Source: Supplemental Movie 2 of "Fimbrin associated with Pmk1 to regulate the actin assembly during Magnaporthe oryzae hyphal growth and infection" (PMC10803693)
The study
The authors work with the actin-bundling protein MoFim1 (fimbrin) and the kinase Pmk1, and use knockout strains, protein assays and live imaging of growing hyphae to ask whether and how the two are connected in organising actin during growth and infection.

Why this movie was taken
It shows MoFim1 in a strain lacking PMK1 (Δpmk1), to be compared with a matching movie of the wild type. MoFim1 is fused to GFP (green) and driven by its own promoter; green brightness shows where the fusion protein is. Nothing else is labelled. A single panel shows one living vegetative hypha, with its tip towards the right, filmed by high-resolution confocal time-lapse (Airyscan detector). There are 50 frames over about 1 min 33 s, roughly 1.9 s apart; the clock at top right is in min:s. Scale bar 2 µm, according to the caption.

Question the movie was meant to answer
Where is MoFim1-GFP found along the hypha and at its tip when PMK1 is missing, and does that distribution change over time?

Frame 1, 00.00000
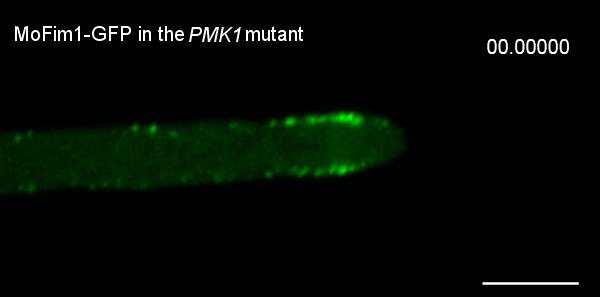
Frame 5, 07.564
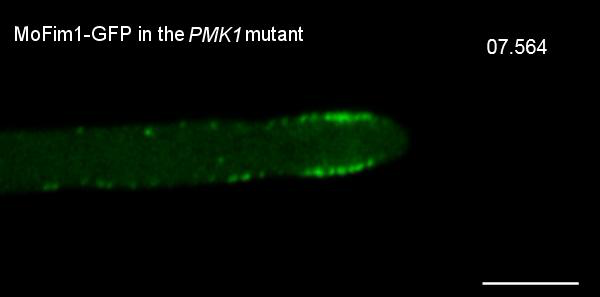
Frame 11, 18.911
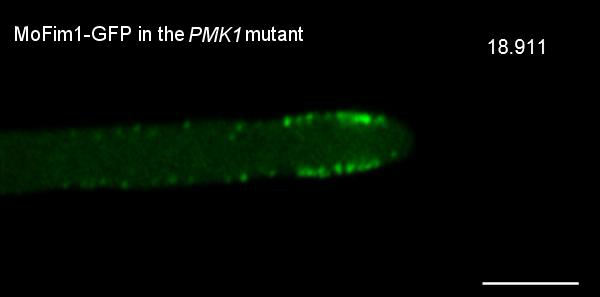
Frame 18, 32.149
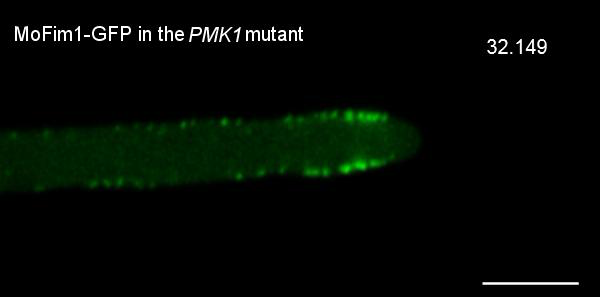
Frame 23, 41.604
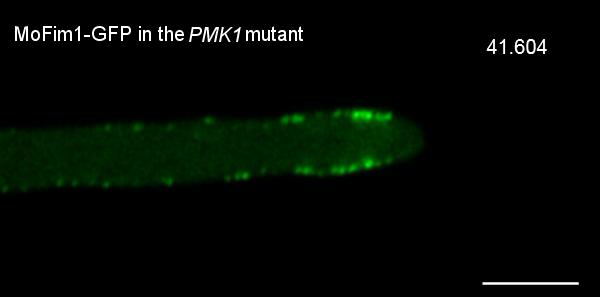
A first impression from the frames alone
The apical MoFim1 pool is missing although the endocytic collar and tip growth persist. Seen: the extreme apex carries only diffuse MoFim1 in almost every frame, with brief off-axis puncta, while the collar forms and follows the tip for 93 s. From the earlier notes: the matching wild-type hypha has an apical spot or crescent in 43 of 50 frames against 8 of 50 here, and grows at a similar rate (0.62 against 0.55 µm/min). Known: in M. oryzae MoFim1 joins actin at the Spitzenkörper (PMC7098657). Inference: MoFim1 recruitment has two separable arms, a patch arm that works without Pmk1 and an apical arm favoured by it. Because growth continues, the vesicle supply centre itself may be present but without fimbrin.

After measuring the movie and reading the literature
Fimbrin rarely gathers at the tip without Pmk1
In the one mutant fungal filament shown, the actin-bundling protein fimbrin still forms its usual ring of spots behind the tip but rarely gathers at the very front, unlike in the one normal filament shown; the authors already report this.

What could not be tested comes first: there is one hypha per genotype and one optical plane, with no z-stack, no second mutant hypha and no complemented or S94 mutant MoFim1-GFP movie. Cause and mechanism are therefore not established by this movie.

A growing rice blast hypha carries fimbrin in a collar of cortical patches behind the tip and, in the wild-type hypha shown, in a thin pool at the very apex. In the hypha lacking Pmk1 the collar is present in 50 of 50 frames and the tip extends at 0.55 µm/min against 0.63, but an apical object above 1.5 times shank cytosol appears in only 4 of 50 frames, against 34 of 50 in wild type. The first reader's observation is confirmed.

Several measurements narrow it. At 1.5, shank boxes give false positives of 1/200 and 16/200; the strictest edge-ratio test leaves 1/50 against 14/50; the difference vanishes 11 px back from the edge. The mutant's collar is about 20% weaker relative to shank. Its apical edge is softer and its dome narrower, which an off-centre plane would also give. Its apex is not empty: compact, mostly off-axis puncta flash around frames 11-16 and 33-36. The wild-type pool itself nearly disappears around frames 23-28.

The source paper states this result: subapical distribution not significantly changed, tip distribution abolished, Pmk1 required for tip localisation, with stills and line scans in Fig. 4. The split between a Pmk1-independent collar and a Pmk1-dependent apex restates it.

Two of the reader's inferences go too far. Growth is not unaffected: the paper plots slower mutant hyphae (n ≥ 30) and smaller colonies. And an intact vesicle supply centre was not imaged; Lifeact shows no stable actin at the Spitzenkörper in Δpmk1, partly restored by S94D. The paper's biochemistry supports Pmk1 acting on MoFim1 Ser94, but whether fimbrin is missing because actin is unstable, or the reverse, stays open.

Fimbrin absent from the Spitzenkörper is normal in wild-type Aspergillus nidulans.

What the print leaves out is small: the panel marked 01.00 is the frame just before the brightest mutant punctum. That Pmk1 might control persistence rather than initiation of apical assembly rests on two events in one hypha. Z-stacks of more Δpmk1 hyphae and S94A/S94D MoFim1-GFP would decide.

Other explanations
1. Plane or focus: apical pool outside the section. For: softer apical edge and narrower dome. Against: equal shank width, sharp collar spots, in-focus apical puncta when present. About 18%; only a z-stack excludes it.
2. Hypha-to-hypha or temporal variation. For: N = 1 each, and the WT pool itself falls to near background around frames 23-28. Against: the mutant shows no cap across 93 s; the paper's text generalises, though no count of hyphae for localisation was found. About 10%.
3. Display scaling, bleaching, saturation. For: brighter mutant shank lowers ratios. Against: the apex-to-just-behind ratio does not use the shank; similar decline. About 2%.
4. Within genotype-caused loss: secondary to disrupted Spitzenkörper actin rather than lost direct phospho-dependent recruitment. For: Fig. 5B,G. Not distinguishable here.

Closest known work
Nearest: PMC10803693 (source, opened): same movie, same claim, same WT contrast, same intact collar; nothing of the main finding is left as new.
PMC7098657 (passages opened): MoFim1-mCherry at Spitzenkörper, collar and cables in M. oryzae; ABD1 alone reaches apical actin. No Pmk1 loss in the passages read.
PMC12422587 (passages opened): A. nidulans fimbrin in collar patches and absent from the Spitzenkörper in wild type; similar appearance, other species.
PMC3365027 (passages opened): N. crassa fimbrin collar; moves into the dome in Δcrn-1 when polarity is lost; opposite change.
PMC4832064 (passages opened): yeast Cdk1 phosphorylates fimbrin T103, affecting cables and patch/cytosol ratio; different kinase and site.
PMC10522335 (abstract opening only): oscillatory hyphal growth with MAK-2; not fimbrin.

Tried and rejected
Repeated frames, bleaching and saturation: do not explain the difference. General defocus: rejected by spot width; local plane offset at the apex: not rejected. Box size and threshold: direction holds for edge-near boxes, vanishes 11 px back from the edge, and counts shrink under strict thresholds (1/50 against 14/50). 'Equal collar': true in grey levels, about 20% lower relative to shank. 'Growth unaffected': rejected as a general statement by Fig. 4H and Fig. 6. Shared rhythm: not claimed. Frame-based P values from a check: discarded because of autocorrelation.

